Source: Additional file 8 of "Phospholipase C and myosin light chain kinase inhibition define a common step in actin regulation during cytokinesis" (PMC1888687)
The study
The authors add drugs to living crane-fly and Drosophila melanogaster spermatocytes while they divide, and ask what phospholipase C (PLC) and myosin light chain kinase do in cytokinesis. The PLC inhibitor U73122 carries a reactive group resembling N-ethylmaleimide (NEM), a non-specific agent that alkylates cysteines.

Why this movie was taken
NEM alone was tested for comparison with U73122. Primary spermatocytes from third-instar Drosophila larval testes are held in a fibrin clot and perfused with Insect Ringer's buffer; 1 µM NEM is added at 2 min 21 s. No genotype is stated. Single-panel phase-contrast time-lapse, 100× oil objective, no fluorescent marker. For the untreated movie the authors say that mitochondria and parafusorial membranes appear dark and outline the spindle. The printed clock is hr:min:s.ms and runs from 0 to about 27 min; about 82 distinct frames suggests roughly 20 s per frame (inferred). No scale bar is visible in the two frames supplied. Two dividing cells are in view; the caption does not say which is meant.

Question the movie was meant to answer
What happens to the cleavage furrow and to cell shape, if anything, after NEM is added to a dividing cell?

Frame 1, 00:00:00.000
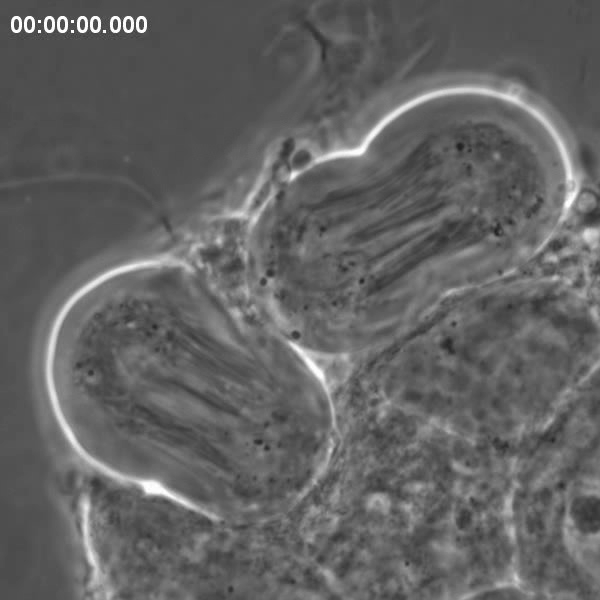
Two Drosophila primary spermatocytes are passing from anaphase into early cytokinesis of, most likely, meiosis I, and neither has yet met NEM. In each, dark streaks run from pole to pole, matching the mitochondria and parafusorial membranes that sheathe the spindle, while granular cytoplasm collects around the poles; chromosomes cannot be made out clearly. One cell has started to furrow: its cortex folds sharply inward on the free side at mid-cell, with a shallower dip opposite, against its neighbour. The other has elongated but has no definite furrow, so it is probably slightly earlier.

From other work, central-spindle and astral microtubules direct RhoA activation at the equator. RhoA promotes formin-driven actin assembly and myosin II activation, building a ring that constricts the cell. The ring must stay anchored to the membrane, which depends partly on PIP2, PLC's substrate, and new membrane must be added. The mitochondria are normally pinched into two sets, and the daughters stay joined by a ring canal.

NEM alkylates exposed cysteines, so it could hit myosin, tubulin or the membrane-fusion ATPase NSF, among others. The test is whether this reactivity alone stalls or reverses furrows or distorts the cells, which would complicate blaming U73122's effects on PLC. These first two minutes serve as each cell's own baseline.

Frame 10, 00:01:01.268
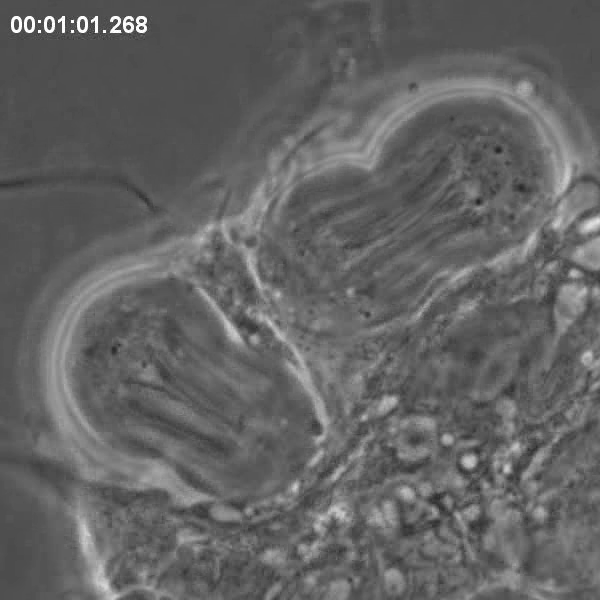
Both spermatocytes continue dividing before NEM arrives, and the later one now seems to be starting its own furrow. In the leading cell, the notch on the free side has become sharper and slightly deeper, as expected if an actomyosin ring is pulling the equatorial membrane inward. The second cell now has a shallow dip on the side facing its neighbour and an inward slope on the opposite side, so its equatorial cortex has probably begun contracting. The plane of focus drifts over this minute, however, so part of the apparent sharpening may be optical.

The mitochondrial and membrane streaks still run unbroken between the poles in both cells, so neither ring has visibly pinched the sheath into two sets yet. The bright vesicles emerging in the adjoining tissue most likely came into view as focus shifted; they precede NEM and cannot be a response to it. The baseline is therefore furrows advancing slowly, still shallow.

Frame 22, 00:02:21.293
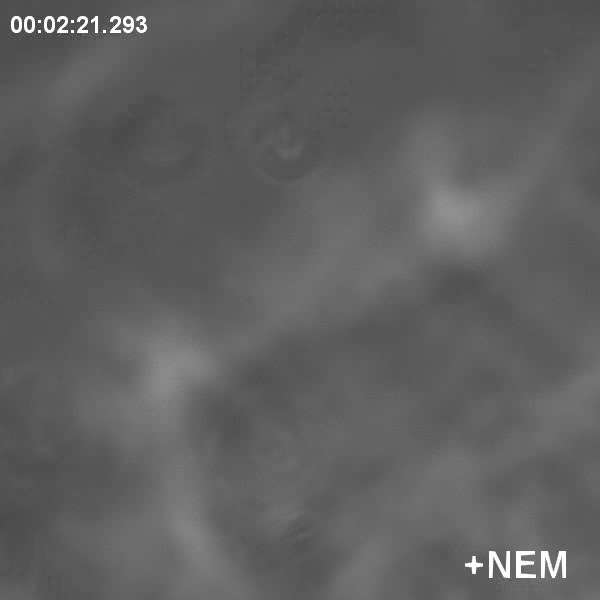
The leading spermatocyte keeps its furrow right up to the NEM addition, and the ring probably spans much of its circumference. As the focal plane shifted, a thin line ran inward from the free-side notch, and an indentation appeared on the opposite side, near the neighbouring tissue. These optical levels differ, so they reveal the furrow's extent better than its rate of ingression. Dark mitochondrial and membrane streaks still cross the equator in the last readable view, so the sheath was not visibly pinched apart.

The second spermatocyte has probably begun to furrow as well. From 1:01 to 1:41 its cortex facing the neighbour ends at mid-cell in a bright, sharp-tipped cleft, the best sign so far of ingression on that side. The cleft stands out partly because of the focal level, so its deepening cannot be measured.

Now, as NEM enters, both cells are too far out of focus to read, probably because perfusion disturbed the preparation. This is not evidence of lysis or furrow regression: the drug has only just been added and may not have reached the cells. Any response must be judged once their outlines return.

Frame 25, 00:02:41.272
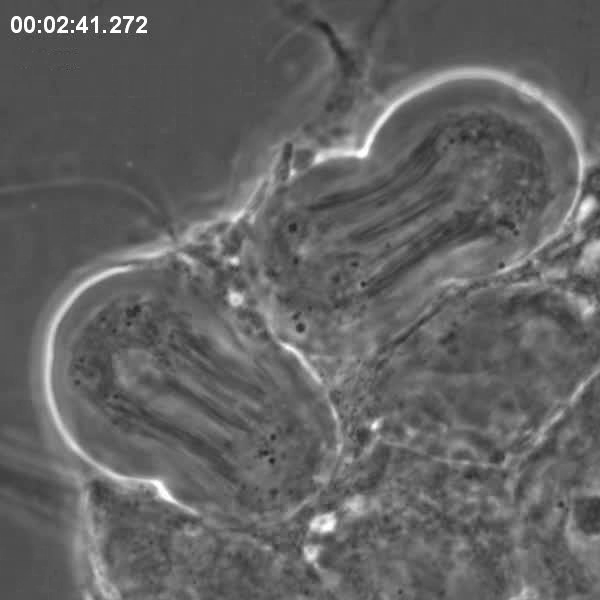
Both spermatocytes come through the NEM addition intact and still in early cytokinesis, which confirms that the preceding blur was a focus disturbance and not lysis. About 20 s after addition, the leading cell's furrow has not relaxed: its cortex still folds at a sharp angle on the free side, with a shallower inward slope opposite, so the equatorial ring is probably still under tension and anchored to the membrane.

The second spermatocyte shows an angle at the equator on its outer side, where it meets the underlying cell. A similar bright angle lay there at 0:00, so contact may shape it as much as contraction does, and it is not a response to NEM.

In both cells, mitochondrial and membrane streaks still cross the equator, so the spindle sheath has neither collapsed nor been pinched in two. A pale rounded zone lies near the second cell's outer pole, probably a separated chromosome mass or young nucleus; it is already present before NEM could have had much effect. NEM has therefore caused no visible immediate damage, but exposure is too brief to show whether ingression will continue or stall.

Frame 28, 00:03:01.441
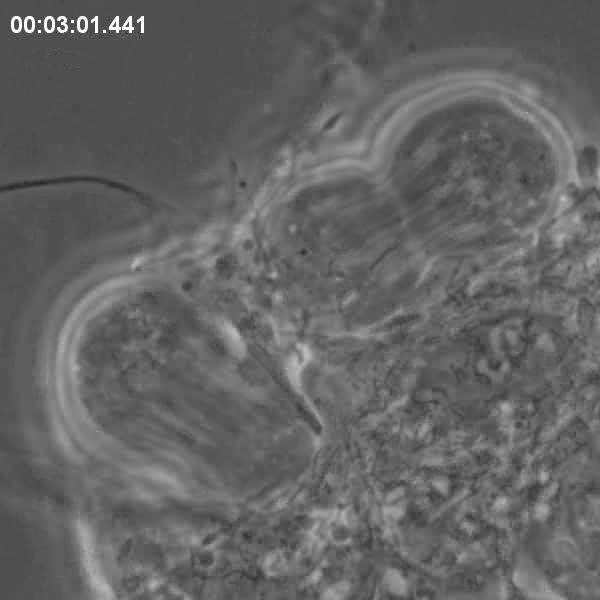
About 40 s after NEM addition, the leading spermatocyte still holds its furrow, so the drug has not made the contractile ring let go of the membrane. The focal plane has moved to another level of the cell. Here a faint line runs inward from the free-side notch across the equator toward an indentation on the opposite side, most likely the furrowed membrane curving over the cell's surface. It resembles the line glimpsed before NEM and supports a ring spanning much of the circumference, but it does not show that the ring has constricted further.

The second spermatocyte remains elongated. At this level the bright cleft facing its neighbour, seen before NEM, is still there, so its early furrow has not let go either. Its outer notch is no longer distinct, but with its edge defocused this cannot be read as furrow regression.

Fainter mitochondrial and membrane streaks still run along both cells; their lower contrast probably reflects focus rather than loss of the spindle sheath. Neither cell blebs or swells, so no NEM effect is visible yet.

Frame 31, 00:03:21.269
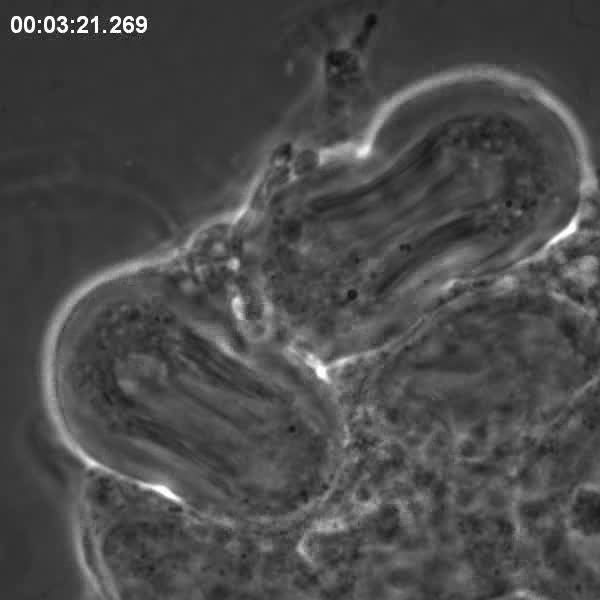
One minute after NEM addition, both spermatocytes keep their anaphase-telophase architecture, and the leading cell's furrow is still held. With focus back near mid-cell, its free-side cortex turns in at a sharp notch, and the mitochondrial and membrane bundle beneath bends inward as if following the waist. The opposite side slopes in only gently, so ingression remains lopsided, and no clear advance shows over the last comparable view.

The dark bundles cross both equators unbroken. This confirms that their earlier fading was optical, and suggests the spindle microtubules they line have not been grossly disrupted. In the second cell, a pale rounded zone near the outer pole excludes the granular organelles; it is probably a separated chromosome mass or re-forming nucleus, though the pole itself could look similar. That cell has only shallow equatorial dips, the outer one partly set by contact with the cell below. Neither cell blebs or swells, but one minute is too short to exclude a slow effect of NEM.

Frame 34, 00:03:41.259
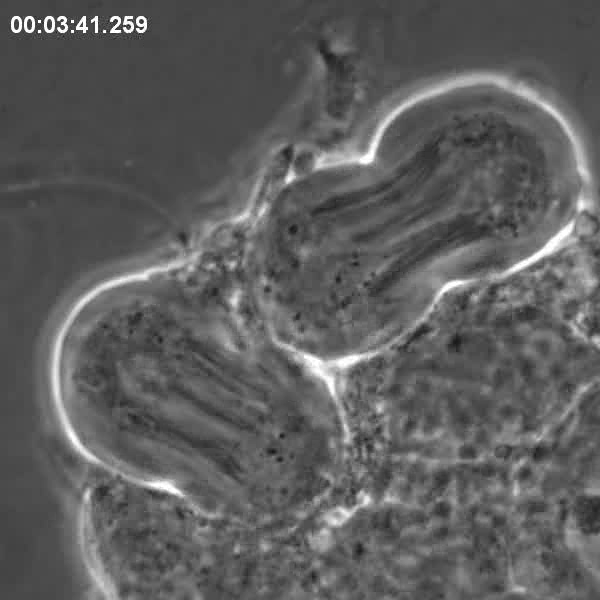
About 80 s after NEM addition, the leading spermatocyte has a furrow on both sides of its equator, so its contractile ring is still holding the membrane in. Its boundary is now in sharp focus, and the side against the neighbouring tissue shows a definite notch facing the free-side one. My earlier description of that side as only gently sloping probably reflected focus as much as a lopsided furrow. The width between the notches is about the same or only slightly less than 20 s ago, so I would not claim measurable constriction, but there is clearly no regression.

The mitochondrial and membrane bundles narrow slightly through the waist and still cross it unbroken, as expected if the ring has not yet reached and divided them.

The second spermatocyte keeps its outer equatorial step and its intact streaks. Its pale polar zone is less distinct, probably from the focus change. Neither cell blebs or swells, so NEM has still produced no visible distortion.

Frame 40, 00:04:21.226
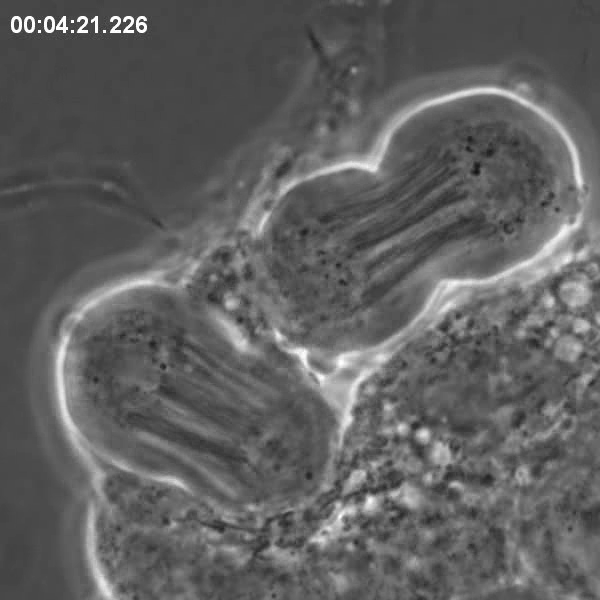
Two minutes after NEM addition, both dividing spermatocytes begin to bleb. Their poles were still smooth at 4:01; by 4:21 a tiny bump has lifted from the second cell's outer pole, and a small loop of membrane bulges into the gap between the cells at the leading cell's inner pole. Such buds probably form where membrane peels from cortical actin and internal pressure pushes cytosol beneath it. NEM could weaken that attachment, but timing alone does not prove it.

The leading cell's furrow holds. Its opposing notches look about a tenth closer than 40 s ago, but the focal level drifts over the same frames, so true ingression is uncertain.

The second cell's bright cleft facing its neighbour is visible again, opposite the persistent outer step. It looks much as it did at 1:01 to 1:41, so this furrow began before NEM and has been kept, without clear deepening.

Mitochondrial and membrane bundles cross both equators unbroken, so neither sheath has been divided. The vesicles in adjoining tissue also appeared before NEM, so their return is not a drug response.

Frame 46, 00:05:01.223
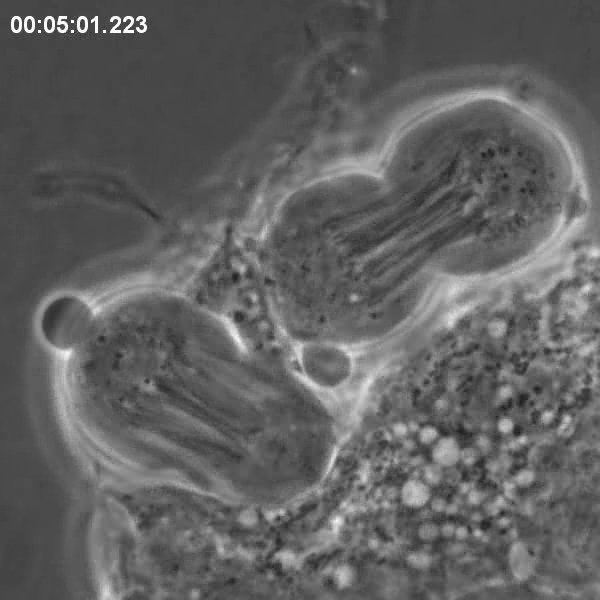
Polar blebs inflate fast while the leading spermatocyte holds its furrow, about two and a half minutes into NEM. At the second cell's outer pole the bud seen at 4:21 swells within 40 s into a smooth, organelle-free sphere about a sixth of the cell's length. A similar sphere grows at the leading cell's inner pole, in the gap between the cells, so its owner is less certain. In other cells, bleb growth is fed by cytoplasm flowing in from the cell body without a change in total volume (PMC6391022), and the same probably happens here. Polar blebs also occur in untreated dividing cells of other types, where they relieve pressure from the ring, so a drug effect is plausible but not proven.

The leading cell's waist looks narrower again, but its edges soften and split into fringes as focus drifts, so this is not good evidence of constriction. Its mitochondrial and membrane bundles still cross the waist undivided. The second cell keeps its cleft without clear deepening.

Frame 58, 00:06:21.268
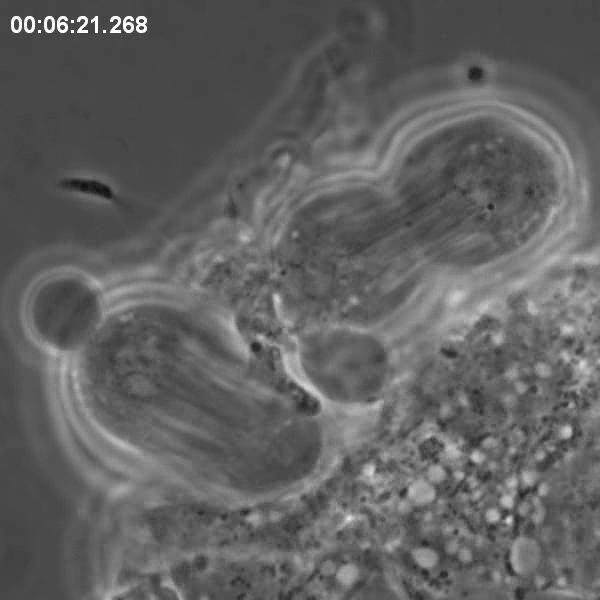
Both polar blebs keep inflating without retracting, while the leading spermatocyte holds its furrow. The second cell's outer bleb widens by at least a quarter and the inner one nearly doubles in width. Growth looks slower after 5:41, but the cells go further out of focus then, which makes a bleb's dark interior look smaller, so a true stall cannot be claimed. A bright gap now separates the inner bleb from the second cell, so it most likely belongs to the leading cell. In other cells, blebs usually shrink as actin and myosin reassemble beneath the membrane; poor cortical repair, perhaps through NEM alkylation, could explain why these do not, but is unproven.

The leading waist has not reopened, though defocused edges prevent any claim of further constriction. Streaks still cross both equators. The second cell keeps its one-sided cleft, but its outer step flattens; this may be relaxation, focus, or changed contact below. A faintly outlined round zone near its outer pole fits the chromosome mass or nucleus suggested at 2:41.

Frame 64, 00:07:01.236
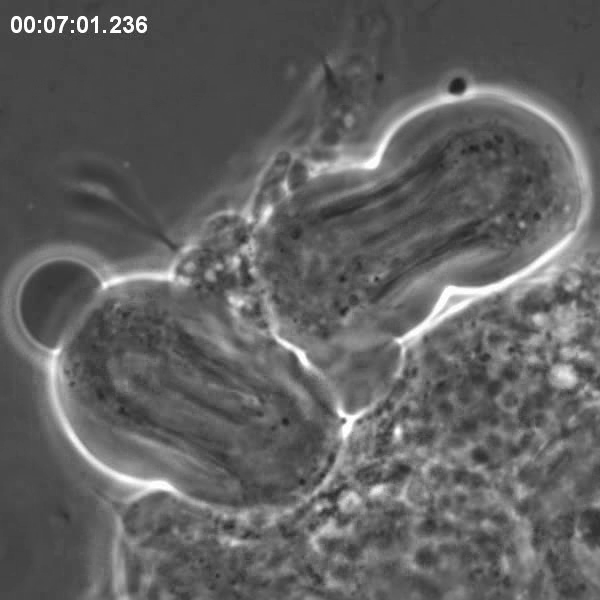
Nearly five minutes into NEM, both spermatocytes are still furrowed but far from divided, and the blebs remain inflated. Little changes until a focus jump brings the cell margins into sharp view. The leading cell's opposing notches are distinct, yet its waist is still about three-quarters of the lobe width and hardly narrower than in the equally sharp view at 3:41. Ingression has therefore almost stopped over these three minutes, and the narrowing seen at softer focus was optical. The ring has not reached the spindle sheath: a clear cytoplasmic band separates the membrane from continuous mitochondrial and membrane bundles.

The inner bleb opens into the leading cell's pole, confirming its owner. Granules stop at its base, perhaps because detached cortex remains there as a sieve. Both blebs have broad bases; much of their sudden enlargement in this last step is optical, although growth may continue beneath it.

The second cell's outer step persists, so its flattening was probably optical too. Its inner cleft is not evident at this level, so the depth of that furrow stays unknown.

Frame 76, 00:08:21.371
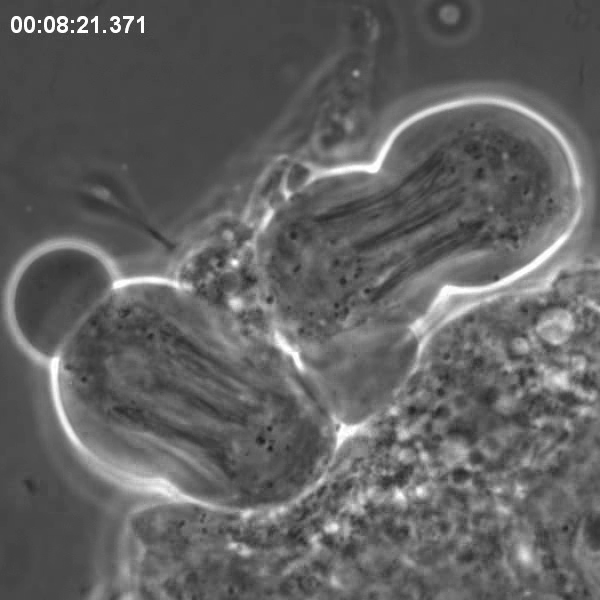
Six minutes after NEM addition, the leading spermatocyte looks close to stalled while the polar cortex of both cells keeps giving way. Its notches stay sharp but draw only about 3% closer in 80 s, which is within focus error. The ring is therefore still holding the membrane but producing little net ingression, and undivided mitochondrial and membrane bundles still cross the waist.

Both blebs expand. The second cell's outer bleb widens by about a quarter and its base by nearly a fifth, with the margins sharp throughout, so more membrane is probably peeling from the cortex. The leading cell's inner bleb spreads into the neighbouring tissue and remains granule-free. Cytosol is probably flowing into poles too weak to resist pressure. Poor actin reattachment under NEM would fit, but there is no untreated comparison here.

The second cell's outer step has become shallow, perhaps relaxing, but its softened edge leaves regression unproven. Intact streaks in both cells argue against gross spindle disassembly.

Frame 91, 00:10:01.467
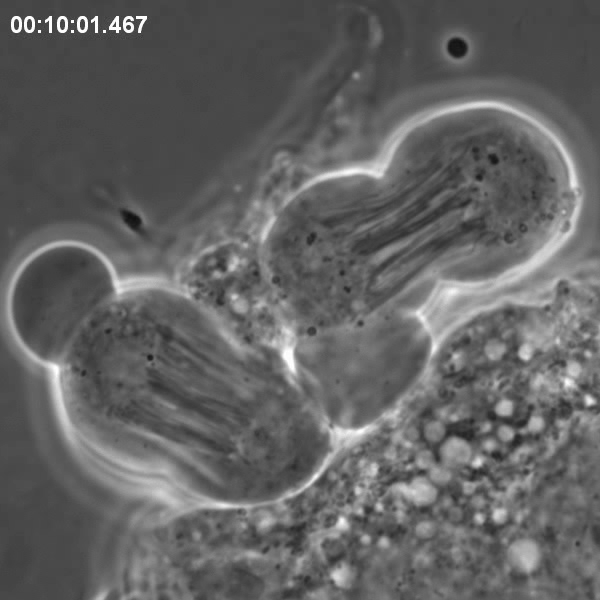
The leading spermatocyte still holds its furrow without clear progress. Its notches look about a tenth closer over 100 s, but the margins soften steadily over the same frames, as they did between 3:41 and 6:41, when similar narrowing vanished in the next sharp view. The ring probably still pulls, yet mitochondrial and membrane bundles cross the waist uncut nearly eight minutes after NEM addition.

Both polar blebs go on growing, more slowly than before. The leading cell's inner bleb broadens and its margin creeps toward the furrow, probably as cytosol keeps entering and more membrane separates from the cortex. The second cell's outer bleb widens by several per cent even though softer focus would make it look smaller. Neither retracts, so membrane tension has not yet balanced the pressure.

The second cell's furrow does not clearly advance. A faint pale zone lies near its inner pole, where one was also visible before NEM, so it does not show a new step in nuclear re-formation.

In the adjoining tissue, some vesicles sharpen while others fade, consistent with refocusing and not drug-induced vacuolation.

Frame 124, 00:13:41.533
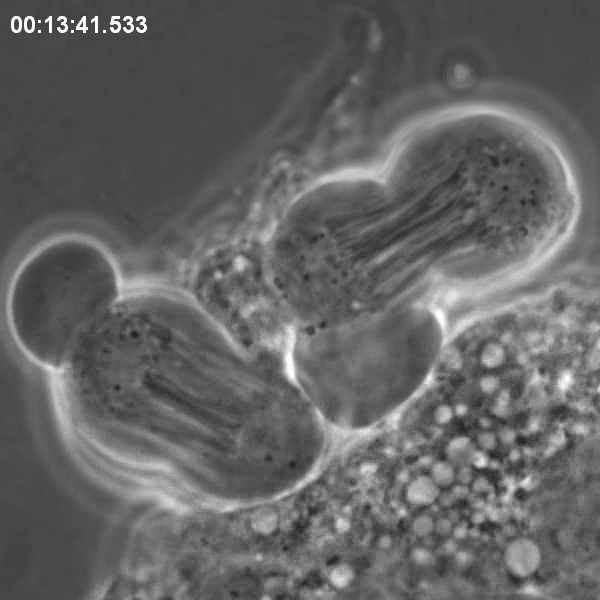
Eleven minutes after NEM addition, both spermatocytes remain undivided and the leading furrow advances little, if at all. A sharp view at 10:21 puts its notches as far apart as at 8:21, so the narrowing at 10:01 was optical. They then look closer again as focus drifts and the margins soften, and the bundles seem to lie more tightly together at the waist; a weakly pulling ring would fit, but the amount is uncertain. The mitochondrial and membrane bundles remain uncut.

The second cell again shows an indentation facing its neighbour, opposite the outer step. It resembles the cleft seen earlier at softer focus, so its shallow furrow probably persists and the relaxation suggested at 8:21 is less likely.

The leading cell's inner bleb keeps spreading, its near margin approaching the furrow; membrane is probably still peeling off the polar cortex and letting cytosol in. The outer bleb grows little after 10:21, so pressure and membrane tension may be close to balance there. Neither retracts, consistent with poor cortical repair. More vesicles appear in the adjoining tissue, but the refocusing prevents attributing this to NEM.

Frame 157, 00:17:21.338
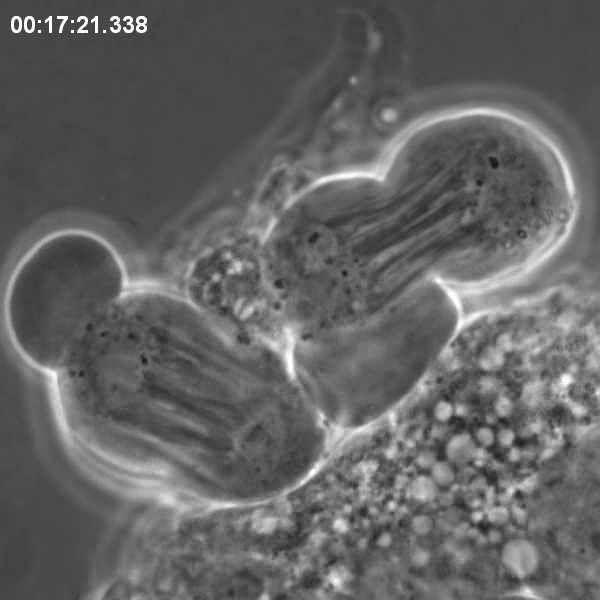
Furrow ingression is now very slow or stalled, while the leading spermatocyte's polar bleb has spread until its near margin meets the furrow. That margin covers the remaining distance mostly by about 15:21, then stops at the notch as the bleb bulges further toward the neighbouring tissue. Membrane probably peels readily from the polar cortex but is held at the equator by the contractile ring.

In a sharp view at 14:01 the leading cell's notches are only about a twentieth closer than at 10:21. Afterwards the side bordering the bleb becomes a narrow cleft, but this coincides with the bleb's arrival and softer focus, so it is weak evidence of constriction. Its mitochondrial and membrane bundles still cross the waist uncut, 15 minutes after NEM addition. The second cell's inner indentation is shallower and its equator looks broader; its furrow may be relaxing, although focus contributes. Its outer bleb is about a tenth wider than at 10:21, so it has not stopped growing.

A rounded zone with a distinct outline lies at each cell's inner pole and is probably a nucleus. Paler zones stood at the second cell's poles before NEM, so this need not mean that meiotic exit has advanced. Without an untreated comparison here, the slow furrow cannot be pinned on NEM.

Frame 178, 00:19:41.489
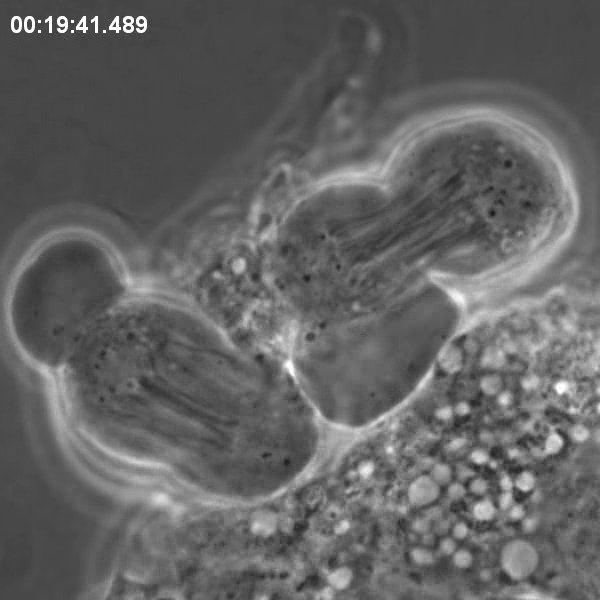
Seventeen minutes after NEM addition, the leading spermatocyte's ring is still holding the furrow. Its notches look 10–15% closer than at 17:21, and the side bordering the bleb becomes a sharper cleft, but focus drifts throughout and makes the cell lobes look smaller too. Earlier narrowing of this kind disappeared on refocusing, so true constriction is probably much less. Mitochondrial and membrane bundles still cross the waist uncut.

Neither bleb retracts; the outer one looks slightly smaller only as its edge softens. A few dark granules lie at or just inside their bases, so the boundary there may be leaky to organelles, although another focal level could superimpose them.

The second cell retains its outer step and only a shallow inner dip, with no clear progress or regression. The rounded zones at the inner poles fade as focus shifts, so this is not evidence that nuclei have broken down.

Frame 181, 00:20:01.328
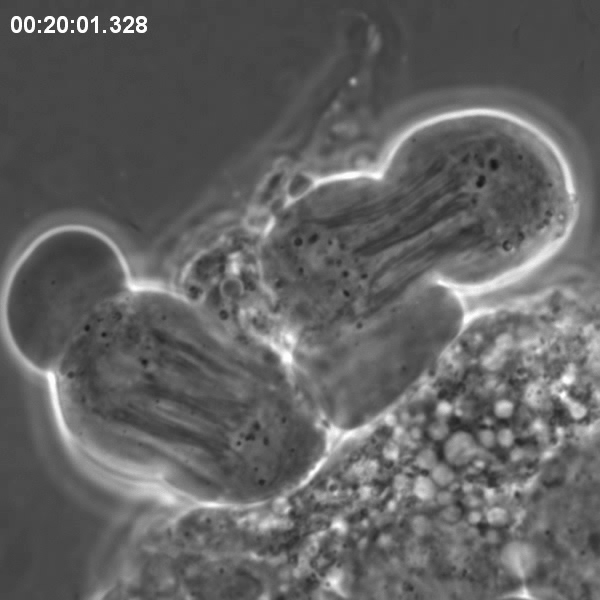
The leading spermatocyte's furrow is held but has made little net progress, nearly 18 minutes into NEM. A focus jump brings its margins into sharp view, and its notches now stand about as far apart as before the narrowing seen at 19:41, which was therefore mostly optical. A true reopening of that size within 20 s is unlikely, since both notches stay sharp and the ring still grips the membrane. Mitochondrial and membrane bundles cross the wide waist uncut, and are crisp in both cells, so spindle organisation has probably survived the alkylating agent.

Both blebs remain inflated and almost free of granules, which again stop along their bases. This favours overlap between focal levels over the leaky boundary I suggested, and fits a persistent barrier such as detached cortex. The outer bleb is wider by about 6% than in the last fairly sharp view near 17:21, so it is probably still growing slowly; the inner one, confined by tissue and the furrow, has hardly changed. The second cell keeps its outer step, but no clear inner cleft, so its furrow is still shallow and unadvanced.

